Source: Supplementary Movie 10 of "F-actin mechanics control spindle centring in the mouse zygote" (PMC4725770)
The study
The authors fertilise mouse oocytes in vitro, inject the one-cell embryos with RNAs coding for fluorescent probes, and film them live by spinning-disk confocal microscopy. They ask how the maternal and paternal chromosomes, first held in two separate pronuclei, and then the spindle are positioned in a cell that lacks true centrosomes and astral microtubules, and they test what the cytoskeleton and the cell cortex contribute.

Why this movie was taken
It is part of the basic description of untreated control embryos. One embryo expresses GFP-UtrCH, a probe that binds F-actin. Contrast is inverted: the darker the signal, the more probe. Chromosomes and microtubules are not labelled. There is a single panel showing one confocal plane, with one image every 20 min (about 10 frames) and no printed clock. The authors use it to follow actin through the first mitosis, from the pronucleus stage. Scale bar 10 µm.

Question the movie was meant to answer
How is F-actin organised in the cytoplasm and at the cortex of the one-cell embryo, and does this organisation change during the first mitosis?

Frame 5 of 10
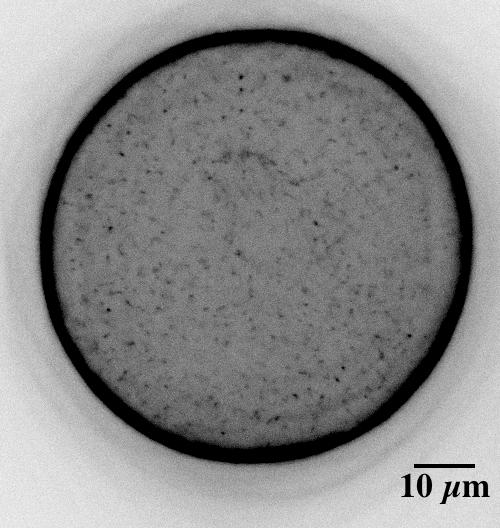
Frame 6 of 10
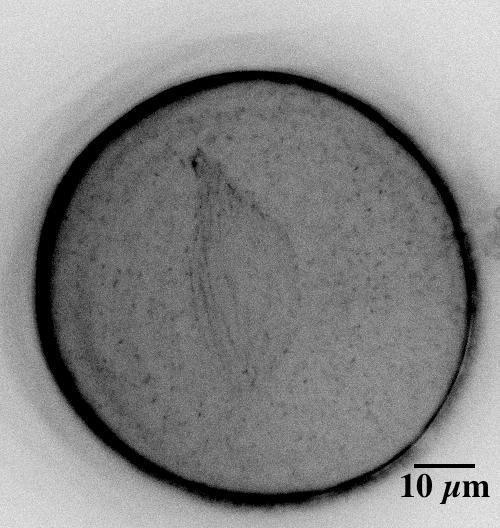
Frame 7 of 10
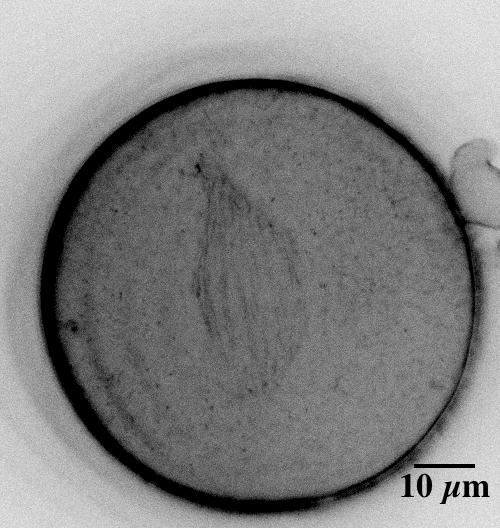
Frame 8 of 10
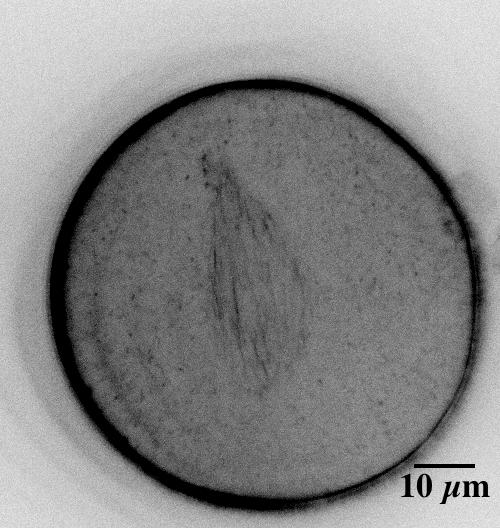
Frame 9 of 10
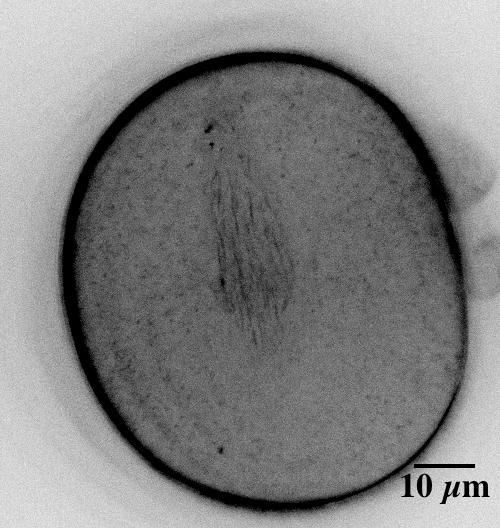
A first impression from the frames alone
F-actin forms a spindle-shaped array in a mitotic zygote whose cytoplasm is otherwise actin-poor. Seen: filaments bow between two converging ends over about 38 µm. From frame 6 to 8 they become straighter and stronger and also fill the interior of the figure, while the surrounding mesh stays sparse. Established: actin runs in and around the meiotic spindle of mouse oocytes, and a branched actin shell surrounds the spindle in older embryos (PMC12719554). Inference: the zygote assembles actin locally on or around its microtubules just when bulk actin is low. This could mechanically couple a spindle without asters to the cytoplasm or cortex, or bundle its fibres. Tubulin is unlabelled, and the embryo shifted by about 7 µm just before the array appeared, so its onset is uncertain.

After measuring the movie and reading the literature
Actin cage around zygote spindle, already reported
In the one-cell mouse embryo, actin filaments form a spindle-shaped basket during the first division; this is real, but it is the "actin cage" the authors themselves describe, measure and test with drugs.

When the mouse zygote enters its first mitosis, the dense actin mesh that fills the pronuclear-stage cytoplasm thins out. A few frames later a basket of long actin filaments stands in the middle of the cell. The first reader's observation is correct: the array is there in 4 of 4 frames (6-9) and in 0 of 5 before, in this one embryo. It spans about 40 µm in frames 6-7. Filament alignment, measured away from the cortex, peaks at 0.28-0.37 in frames 1-5 and 10 but at 0.54-0.63 in frames 6-9, on the array. Signal inside the outline grows from 1.2±2.0 to 19.9±1.3 grey levels above the flanks, and the rim bundle brightens too. The surrounding cytoplasm is poor in actin but already recovering. The embryo moved about 6.6 µm between frames 5 and 6, so the onset is known only to within 20 min and could partly be a change of plane.

Whether the filaments lie on microtubules, and what nucleates them, cannot be tested here, because the paper never images actin and tubulin together. With that limit the explanation is ordinary: this is the source paper's F-actin cage. The authors cite this movie for it, call it probably around the spindle and anchored at the cortex, and show this embryo's stages in Fig 3c. They measured about 41 x 16 µm in 11 controls and a shorter cage when myosin-II is inhibited. Both other whole-cell control metaphase stills contain it, one with the chromosomes in its middle, and the embryo shown after cytochalasin D lacks it. A control just after envelope breakdown also lacks it. Mechanical coupling to the cortex is therefore the authors' own proposal, a spring relaying cortical tension. Against a wider role, removing actin in metaphase did not significantly displace the chromosomes. Bundling of spindle fibres is untested.

The one thing the text does not discuss is the change from a mostly hollow outline to a filled one. Human oocytes have actin throughout the meiotic spindle and between separating chromosomes, so this would be a new case of a known kind. It is not established: one embryo, one plane, hand-set bands, a moving cell. The paper's metaphase controls include both a mainly peripheral cage and one with filaments through its interior, so a section grazing the cage would give the same picture. Commentary on later work describes Arp2/3-dependent peri-spindle actin in early embryos.

Verdict: real, repeated in the paper's figures, and already reported there. Interest is low.

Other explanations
1. Pixel noise, cortex halo or display artefact: below 1%. Order rises to 0.54-0.63 only in frames 6-9, filaments are resolved individually, and the structure recurs in other embryos.
2. Array present earlier but out of plane until the 6.6 µm shift between frames 5 and 6: about 30% for part of the apparent onset. For: the shift. Against: frame 5 cuts the pronuclear region and has only a loose arc; a control just after NEBD has none (Fig 1c, one plane). Not resolvable at 20 min and one plane.
3. Probe artefact: about 3%. Cytochalasin D removes the array (1 embryo shown), so it is F-actin; stabilisation by UtrCH is not excluded, and I found no second actin probe in the passages and figures read.
4. Interior filling is a tangential section of the cage rather than new internal filaments: about 50%. For: one plane, moving and deforming cell; the rim bundle brightens too; Fig 6e's control cage is mainly peripheral while Fig 7c's has filaments through the interior, so both views occur in metaphase. Against: interior excess rises at each of three intervals, 1.2 to 19.9, though from one embryo with hand-set bands.
5. Remnant of nuclear actin after envelope breakdown: about 3%. Frames 2-5 show nuclear or post-nuclear filaments, but loose and poorly aligned.

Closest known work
Nearest: PMC4725770 (source, opened). Same embryo and structure, named the F-actin cage, with size, cortical link, cytochalasin D and ML-7 tests. Left as new: only the unproven rise of interior signal over time, in 1 embryo.
PMC12719554 (opened; a commentary on Hernandez et al., original not opened): preimplantation mouse and human embryos; Arp2/3-dependent peri-spindle actin restrains spindle length. Differs: patch-like shell rather than long filaments.
PMC6789129 (passages read): human oocytes; parallel actin filaments pervade the meiotic spindle, and in anaphase I (1 oocyte) prominent actin fills the space between separated chromosomes. Same as interior filling; differs in being meiosis, fixed human cells.
PMC8077531 (abstract only): actin cage round the mouse meiosis I spindle. PMC10807755 (abstract only): spindle actin in Drosophila meiosis. PMC4191959 (abstract only): ring-like actin round the HeLa metaphase spindle. PMC12733754 (searched within, nothing relevant).

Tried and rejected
Structure-tensor coherence maps with loose masks were dominated by the cortex and gave meaningless region sizes; the phase-scrambled null in a check was too lenient: frames without the array exceeded it as well. A larger-window scan still picked up the cortex (first part), so its Movie 2 values are not compared with the main movie. A scan kept farther from the edge worked. Automatic widths and inner/border ratios for frames 8-9 in a check depended on the fitted limits and were replaced by fixed, hand-set bands. Movie 14 (myosin-II) showed only diffuse central signal, no spindle-shaped array.

